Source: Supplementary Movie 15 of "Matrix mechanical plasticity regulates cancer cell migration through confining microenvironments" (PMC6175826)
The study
The authors embed human breast cancer cells in 3D hydrogels made of interpenetrating networks (IPNs) of alginate and reconstituted basement membrane matrix. The gels have nanometre-scale pores and similar stiffness but differ in mechanical plasticity, meaning how much deformation stays after a force is removed. They film the cells and test how matrix plasticity and different cell pathways affect behaviour.

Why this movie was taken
It is one of a set of close-ups of cells in the high plasticity (HP) gel, each with a different inhibitor or vehicle alone. Here the gel holds MDA-MB-231 cells treated with CK-666 (100 µM in the methods), an Arp 2/3 complex inhibitor, in medium with serum and EGF. Red is RFP-LifeAct, which labels F-actin. White lines are tracks of cell centroids over time; the small white squares are not explained. Single panel, 3D view of a confocal stack spanning 40 µm, with a grid. One frame every 20 min; the printed clock runs from 0:00 to 14:40 h. Scale bar 30 µm.

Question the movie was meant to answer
How do cells in this gel behave, in position and shape, when Arp 2/3 is inhibited?

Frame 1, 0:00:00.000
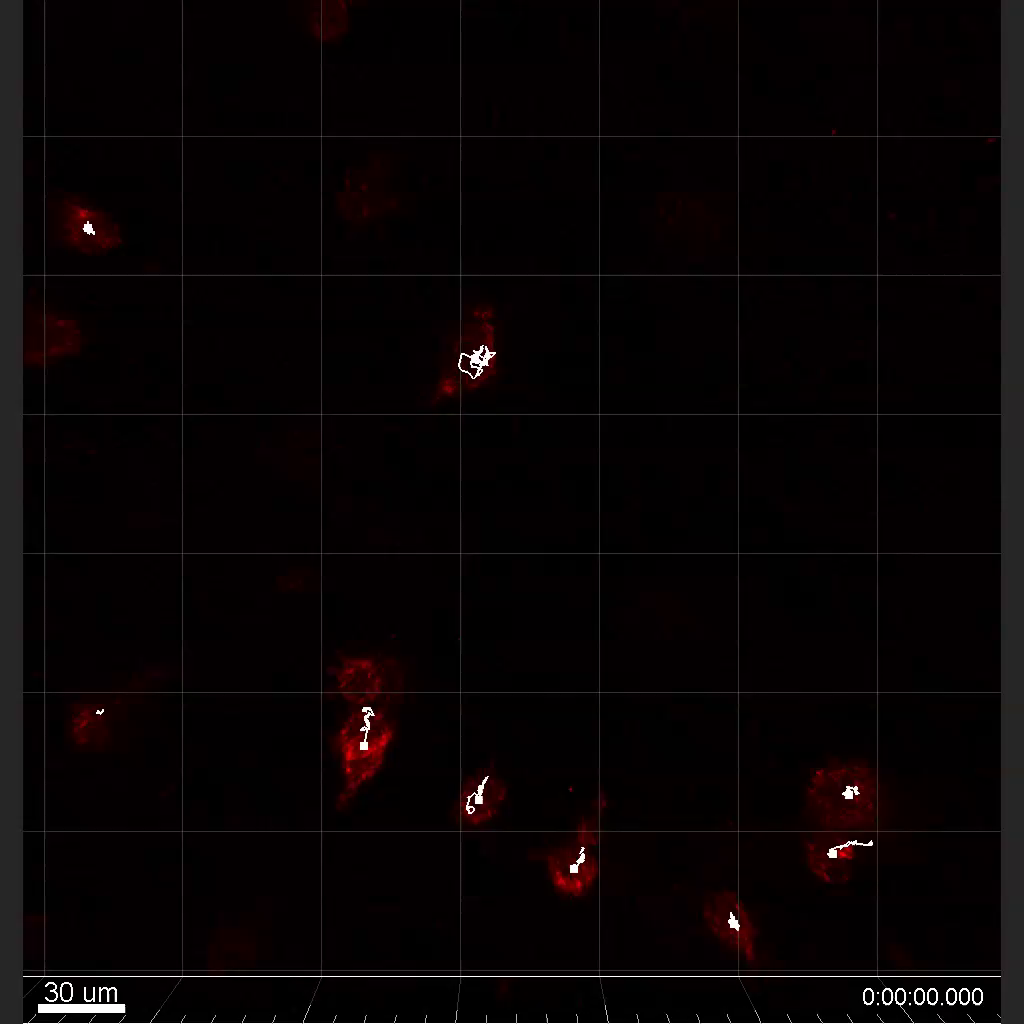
MDA-MB-231 breast cancer cells sit singly or in close pairs inside a gel whose nanometre-scale pores are far smaller than a cell body. Mammalian proteases cannot cut alginate, so to move, a cell must probably push and pull the network open. In a high plasticity gel those deformations partly persist and could leave a usable path. Cells usually generate such forces with actin polymerization and myosin contraction. Arp2/3 nucleates branched actin, which drives broad protrusions and contributes to invadopodia; CK-666 holds the complex inactive, while formin-built linear filaments and myosin should remain available. The experiment therefore asks whether protrusion and migration here need branched actin.

At the start the cells are not uniformly round. LifeAct shows F-actin in patchy cortical and cytoplasmic signal, and several cells are already polarized: one in the lower left pair tapers to a tail, a neighbour extends a narrow process, and the isolated central cell has actin-rich spots near both ends. Thin extensions can thus exist under the drug, though they may predate it. The full tracks are apparently already drawn, and they span roughly 15 µm at most, about a cell diameter or less. That forecasts little net displacement, but without the vehicle control it cannot be attributed to Arp2/3 loss.

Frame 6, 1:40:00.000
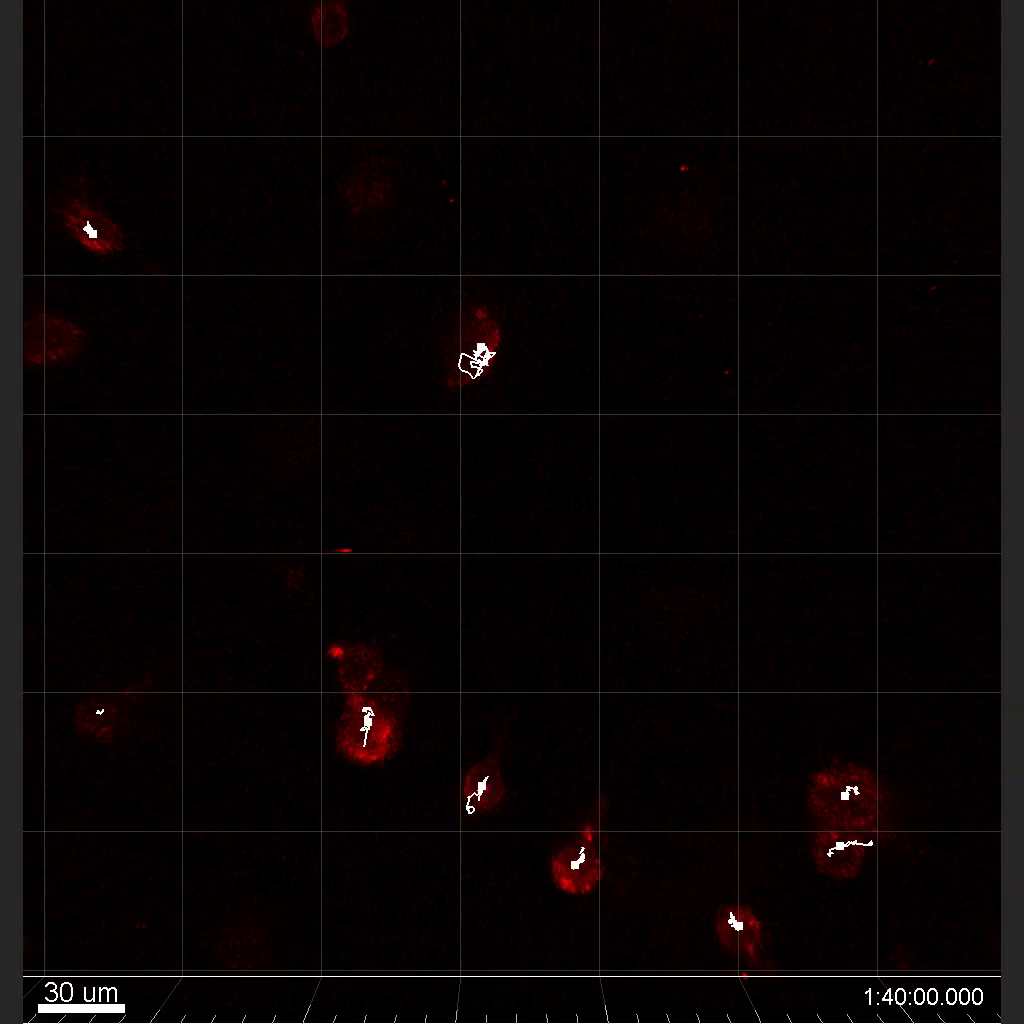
The cells are remodelling their shape faster than they travel. In the lower left pair, the tapered cell withdraws its tail within the first 20 minutes and rounds up, with F-actin dense in the cortex on the side where the tail had been. Actomyosin contraction probably drives this, and it needs no branched actin, though LifeAct does not report myosin. The small squares follow each cell's current centroid: this cell's moves about 8 µm, mostly during that retraction, so much of its track reflects shape change rather than migration.

Its partner pushes out a short point on its far side from about 1:00, and by 1:40 the tip is rich in F-actin. The small cell between this pair and the neighbour with the narrow process also sends out a faint, thin process from about 0:40, and its rounded body shifts about 5 µm the same way. So protrusions can start during filming under CK-666, perhaps through formin-built filaments or residual Arp2/3 activity, and one is accompanied by a modest step of the body. The neighbour's process persists while its body barely shifts, and the central cell's lower actin-rich end shortens and fades. None of this is yet sustained travel.

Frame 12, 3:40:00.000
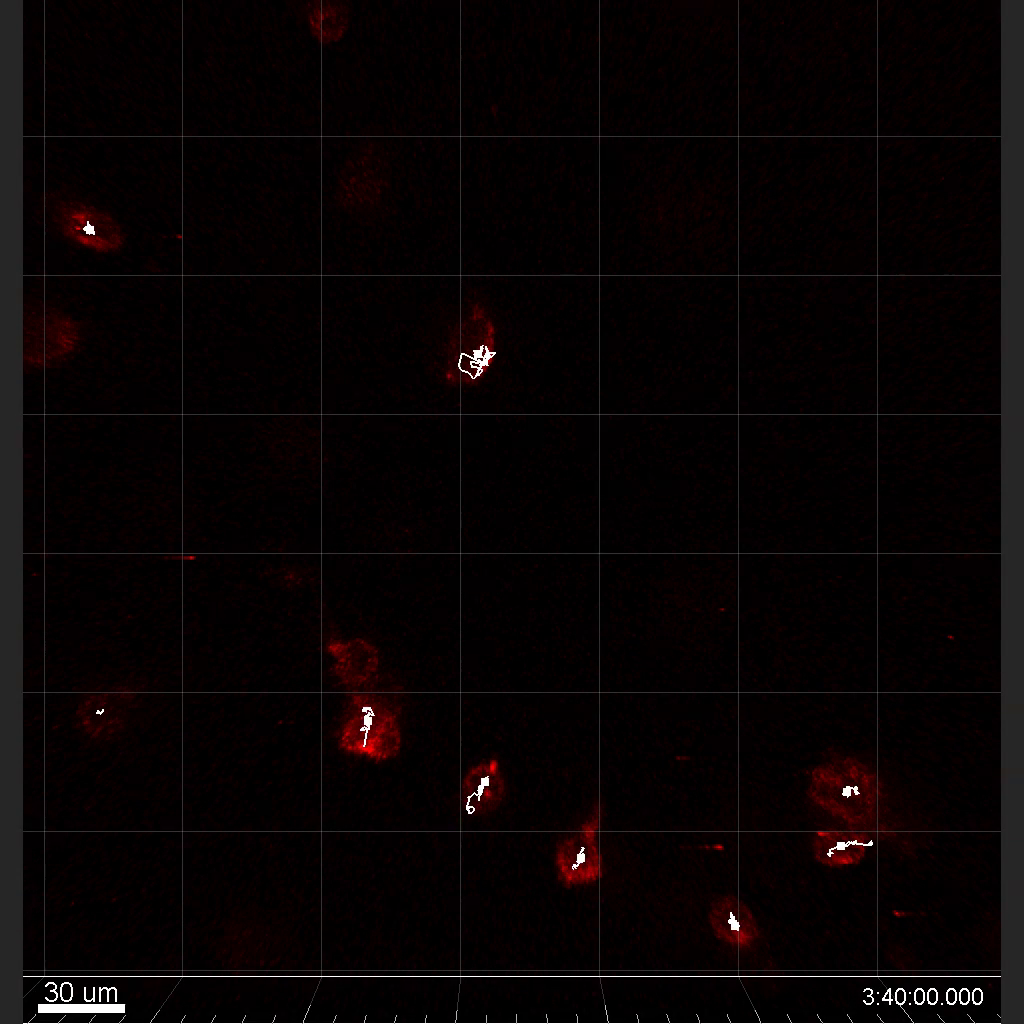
The cells keep reworking their actin and their protrusions, but none carries its body far; marked centroids end the two hours within about 4 µm of where they were. The small cell's thin process lengthens to about 10 µm by 2:00, then shortens, and from 2:40 a compact F-actin-rich nub sits at that pole while the body barely follows. This could be a contracting or collapsing process, or local assembly of formin-built filaments; LifeAct cannot separate these.

The central cell makes a more abrupt attempt. From its lower pole, where the elongated end had faded, a faint, thin process appears at 3:00, reaches almost 20 µm at 3:20 and is gone by 3:40, leaving an F-actin spot at its root. A process that long, built and lost within an hour, fits bundled filaments more than a broad branched network, though its nucleator is not shown.

The neighbour's process and the pair partner's pointed tip both persist, so failure to form or hold a protrusion cannot by itself explain the lack of travel here. The partner's tip brightens and dims without lasting advance, suggesting that force, adhesion or widening of the gel is inadequate, though these were not measured.

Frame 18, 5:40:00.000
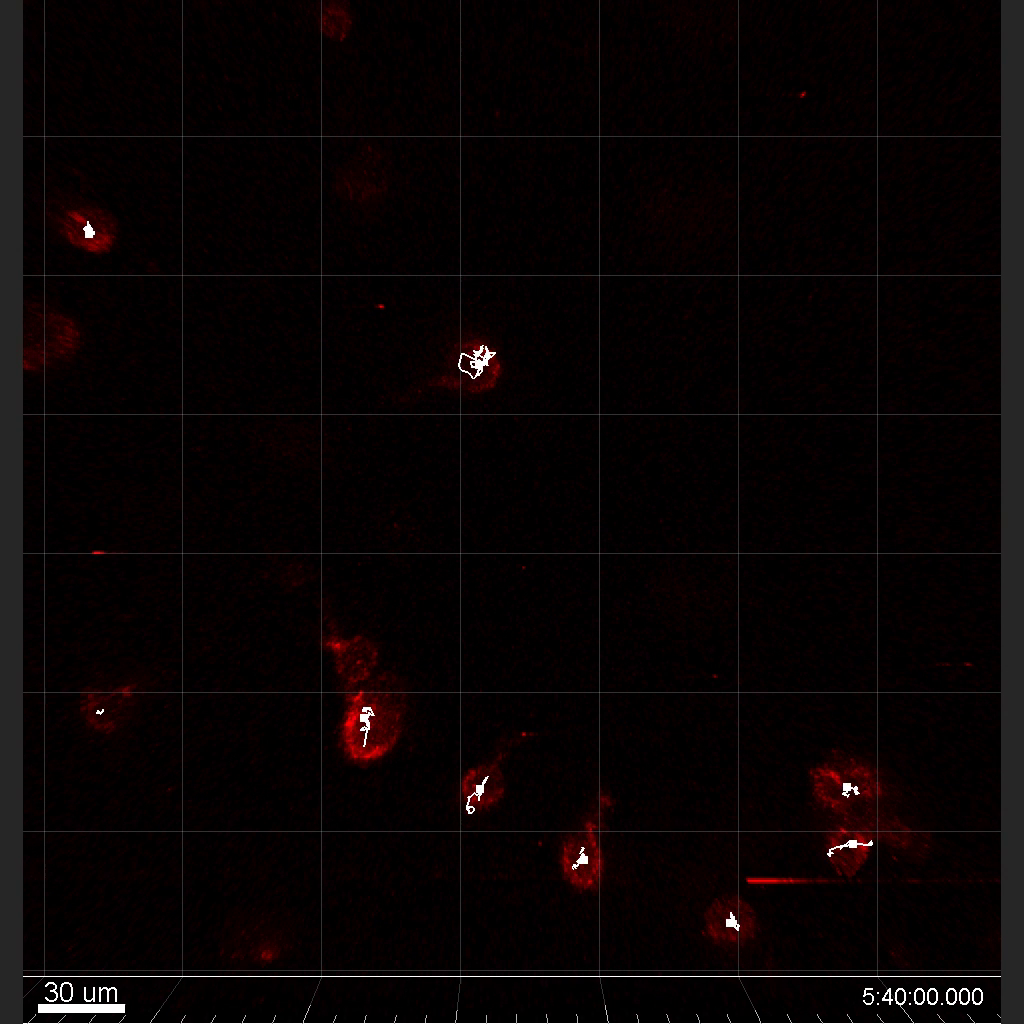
The cells are still making new protrusions more than four hours into filming under CK-666, and not all of them are thin. In the lower right pair, the lower cell now carries a broad, fan-like extension: faint signal gathers there from about 4:00, and by 5:20 it spreads roughly 25 µm from the cell with F-actin streaks along its length. The rounded body shifts about 3 µm toward its base. Residual branched actin could contribute, since CK-666 spares branching by ArpC1B-containing Arp2/3 complexes in vitro [PMC11316031], but formin-built bundles, or a second cell lying deeper, remain possible.

The small cell's F-actin-rich nub disperses by 4:40; the same pole sharpens from 5:00 and by 5:40 carries a thin process. Its outline stays put, so the 3 µm centroid shift away from the process is mostly redistributed actin. The process points the way the earlier extension did, so it may be re-entering a channel kept open by the plastic gel, though the gel is not visible.

The central cell loses its elongated upper end and rounds up by 4:40, and by then its thin process is out again on the flank that carried one at 3:20. It reaches about 20 µm by 5:20, while the dense cortical F-actin moves from the upper edge to the side opposite the process.

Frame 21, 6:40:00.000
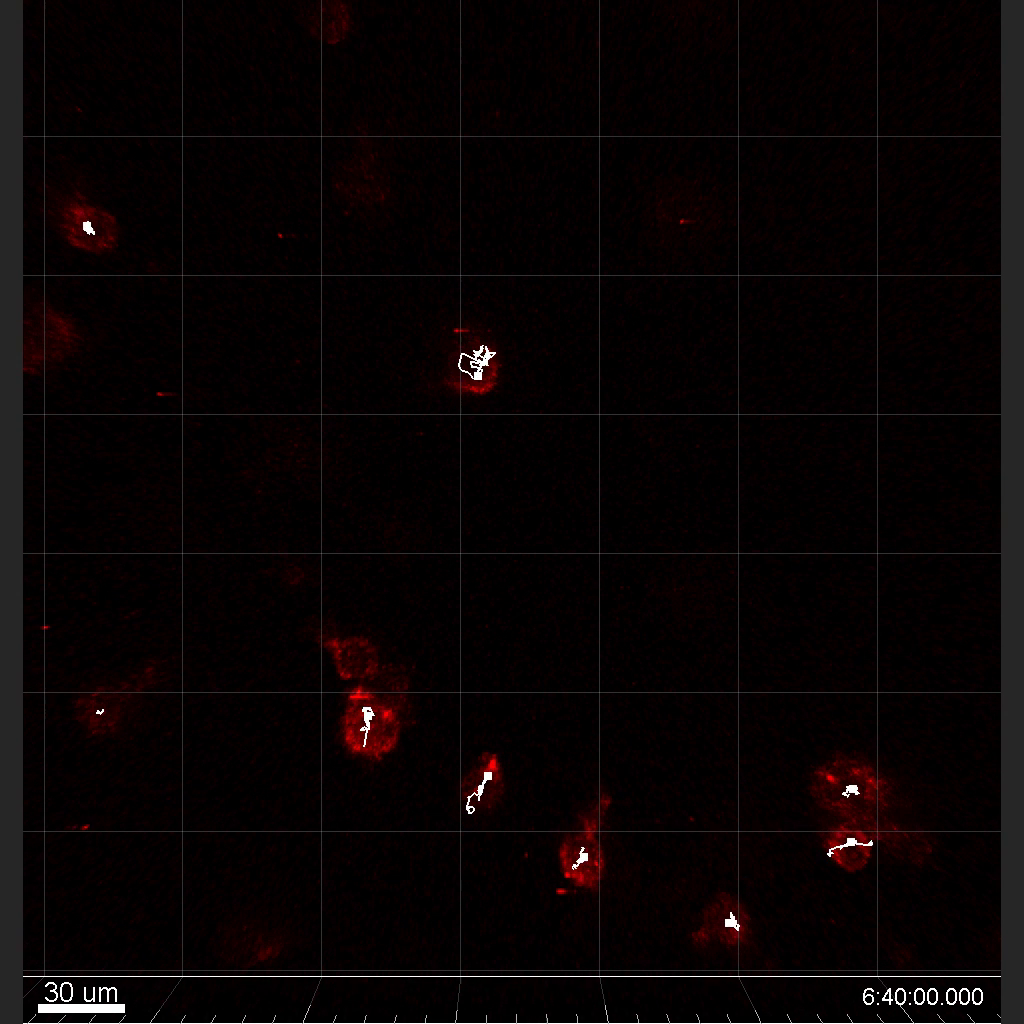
The two thin processes made in the last hours are withdrawn, with little body travel. The small cell's process is still lengthening at 6:00, when it reaches about 15 µm past the cell edge, yet it is gone by 6:20, leaving an irregular, blunt pole where F-actin gathers into a dense cap by 6:40. Actomyosin contraction, or collapse of the process's actin, could produce this. Its centroid shifts about 5 µm toward the cap while the outline moves only about 2 µm, so redistributed LifeAct signal accounts for much of the step.

The central cell's process also shortens and is barely detectable by 6:40. Meanwhile its dense cortical F-actin slides from the side opposite the process to the cell's lower edge. In the lower left pair, the rounded cell's cortical F-actin shifts around its edge without a lasting protrusion.

Retraction is not universal: the neighbour keeps its narrow process, and the fan beside the lower right cell holds its length and its F-actin streaks. Thin processes here turn over within an hour or two, while a broader or older one can be held. Cycles of extension and withdrawal, more than absent protrusion, characterize these cells under CK-666.

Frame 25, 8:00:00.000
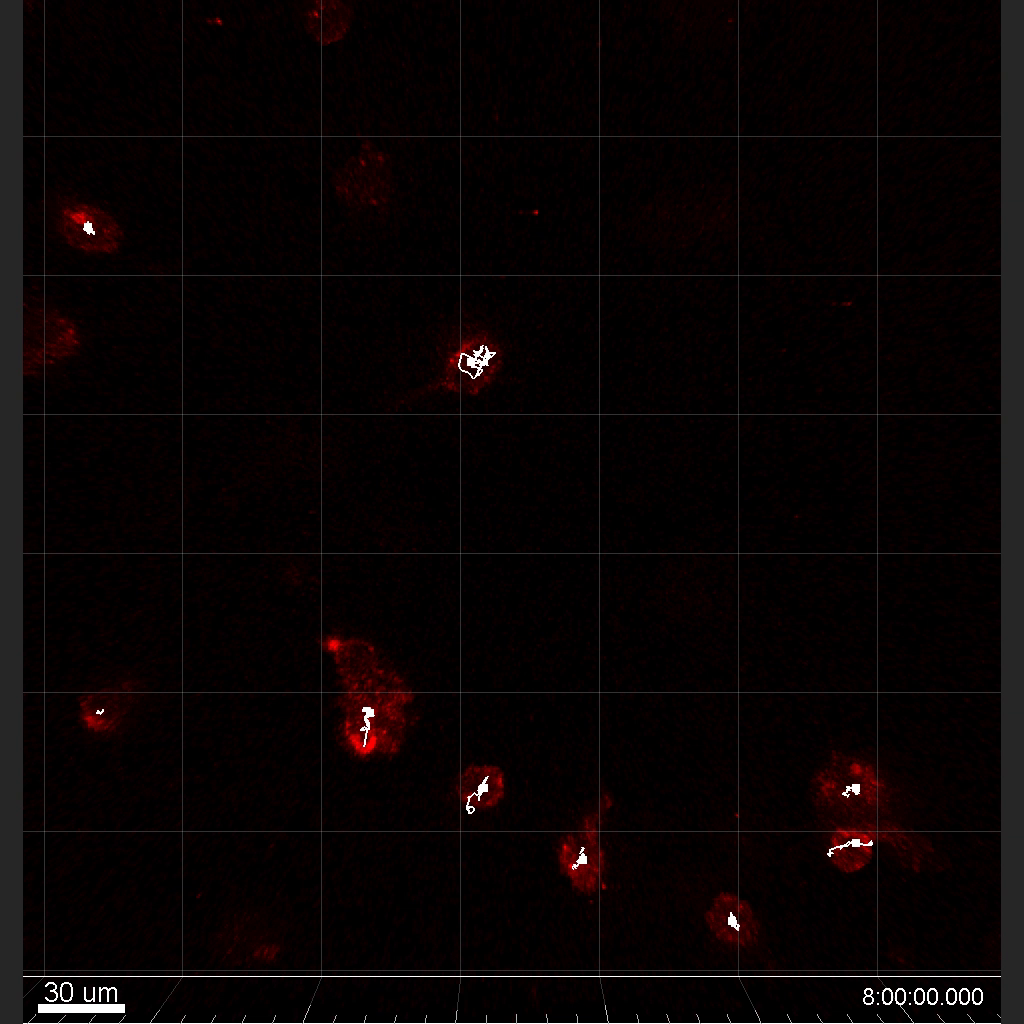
The cells keep cycling between polarized and rounded states without turning those cycles into travel. The small cell loses its dense F-actin cap and rounds up, and its centroid slips back about 4 µm, undoing most of its previous step. This supports the view that such steps reflect actin redistribution and shape change more than migration.

The central cell re-extends its thin process from the same flank: it is out again at 7:00, shortens at 7:20, and reaches roughly 20 µm by 8:00, as the F-actin crescent along that cell's edge weakens. Its centroid shifts about 5 µm, but not along the process, so the body is not following. Formin-driven bundling is a plausible engine, perhaps within a previously opened channel.

In the lower left pair, the partner sends faint F-actin about 10 µm beyond its tip from 7:00 to 7:40, then draws it back to a bright spot by 8:00. F-actin concentrates at the rounded cell's pole opposite its partner, possibly a contractile cortex, yet its centroid holds. A dim lobe that has lain between the two for hours brightens. It could be part of the rounded cell or another cell overlapping in depth.

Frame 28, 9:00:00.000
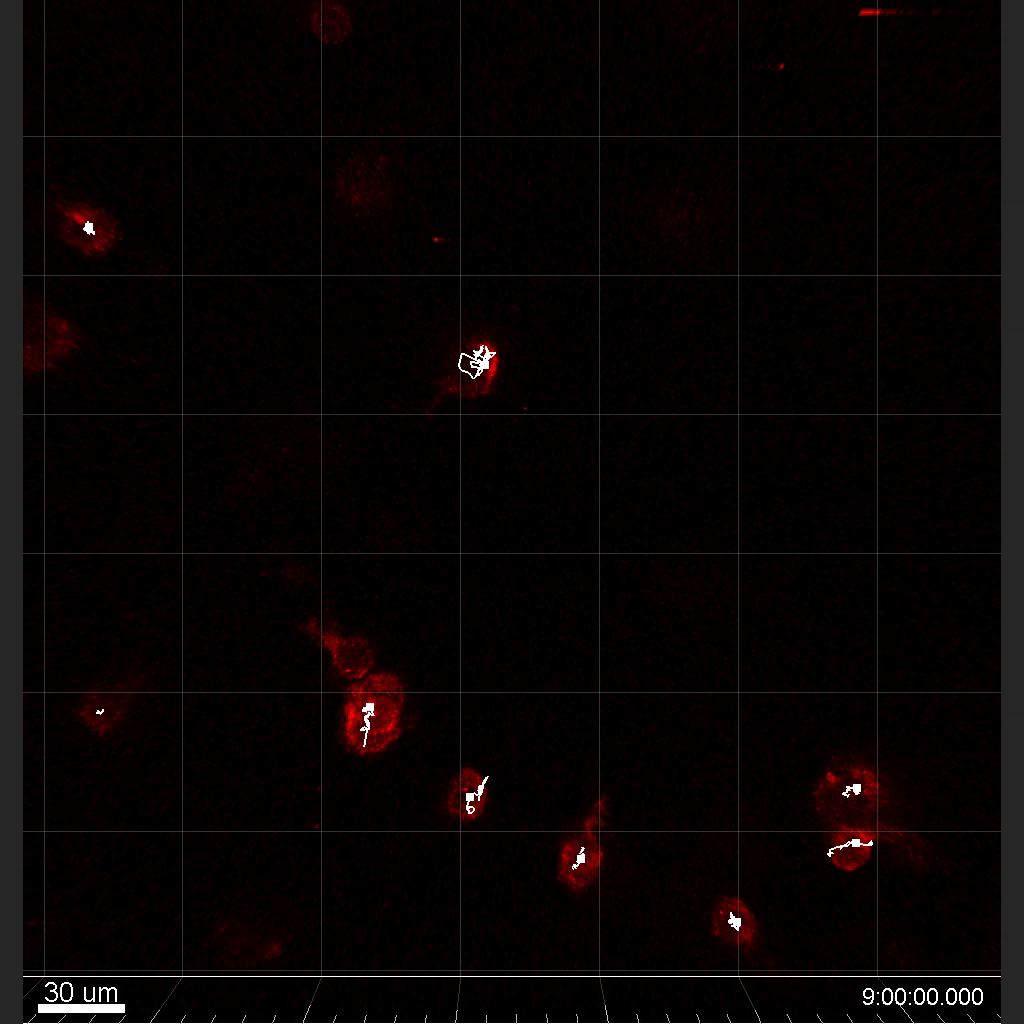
The lower left pair is reorganizing its cortical actin strongly while its tracked centroid moves little. The rounded cell's dense F-actin patch moves from the far pole to one flank at 8:20, to the other side of the base at 8:40, and back to the first flank by 9:00. The dim lobe on its partner's side brightens at 8:20 into a closed F-actin outline with a boundary across the waist, and by 9:00 the two lobes read as a single oval. Shifting cortical contraction could pinch one cell this way; a further cell overlapping in depth is as likely. A boundary with the partner is now clear, so the partner is a distinct body.

The partner's bright tip disperses from 8:40 as F-actin again reaches about 12 µm beyond it, yet the body does not follow. The central cell's process shortens and broadens at 8:20–8:40, then a thin one projects again at 9:00 at a steeper angle, while its F-actin crescent rebuilds on the opposite side and draws the centroid that way.

The small cell's whole outline shifts by about 5 µm, away from the pole that carried its earlier processes, so small body displacements do occur alongside the shape changes.

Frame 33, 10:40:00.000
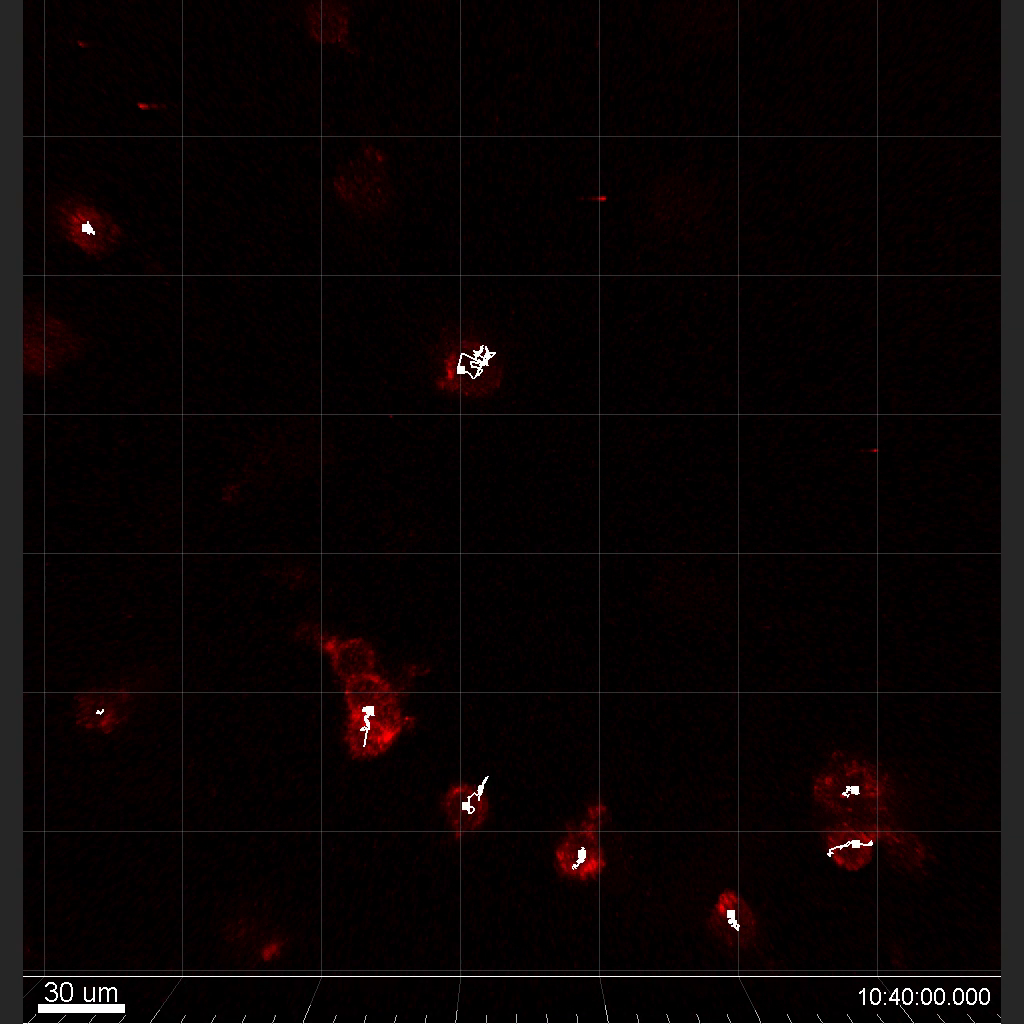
The cells keep moving cortical F-actin around their edges while most bodies shift only a few micrometres. In the central cell the dense crescent travels roughly half the circumference, reaching the lower edge by 10:00 and the flank bearing the thin process by 10:40, where the process has shortened to a blunt lobe. The centroid shifts about 8 µm, but the outline moves only about 2 µm, so this large track change is mainly F-actin redistribution. It repeats, in the same rotational sense, the path from upper edge to lower edge seen between 4:40 and 6:40. A travelling zone of assembly or contraction could do this; without a myosin marker they cannot be told apart.

The small cell's outline moves a further 4 µm or so in the direction it was already going. At 10:00 it shows two short projections on that side, both nearly gone by 10:40.

In the lower left pair, the rounded cell repeatedly looks two-lobed and puts out small side nubs from 9:20, with its centroid steady. Its partner's F-actin condenses again at the old tip position, with only a faint extension beyond. The neighbour's long-lived process is shorter by 10:40 as its body edges about 3 µm toward it, so the shortening reflects body movement as well as possible retraction.

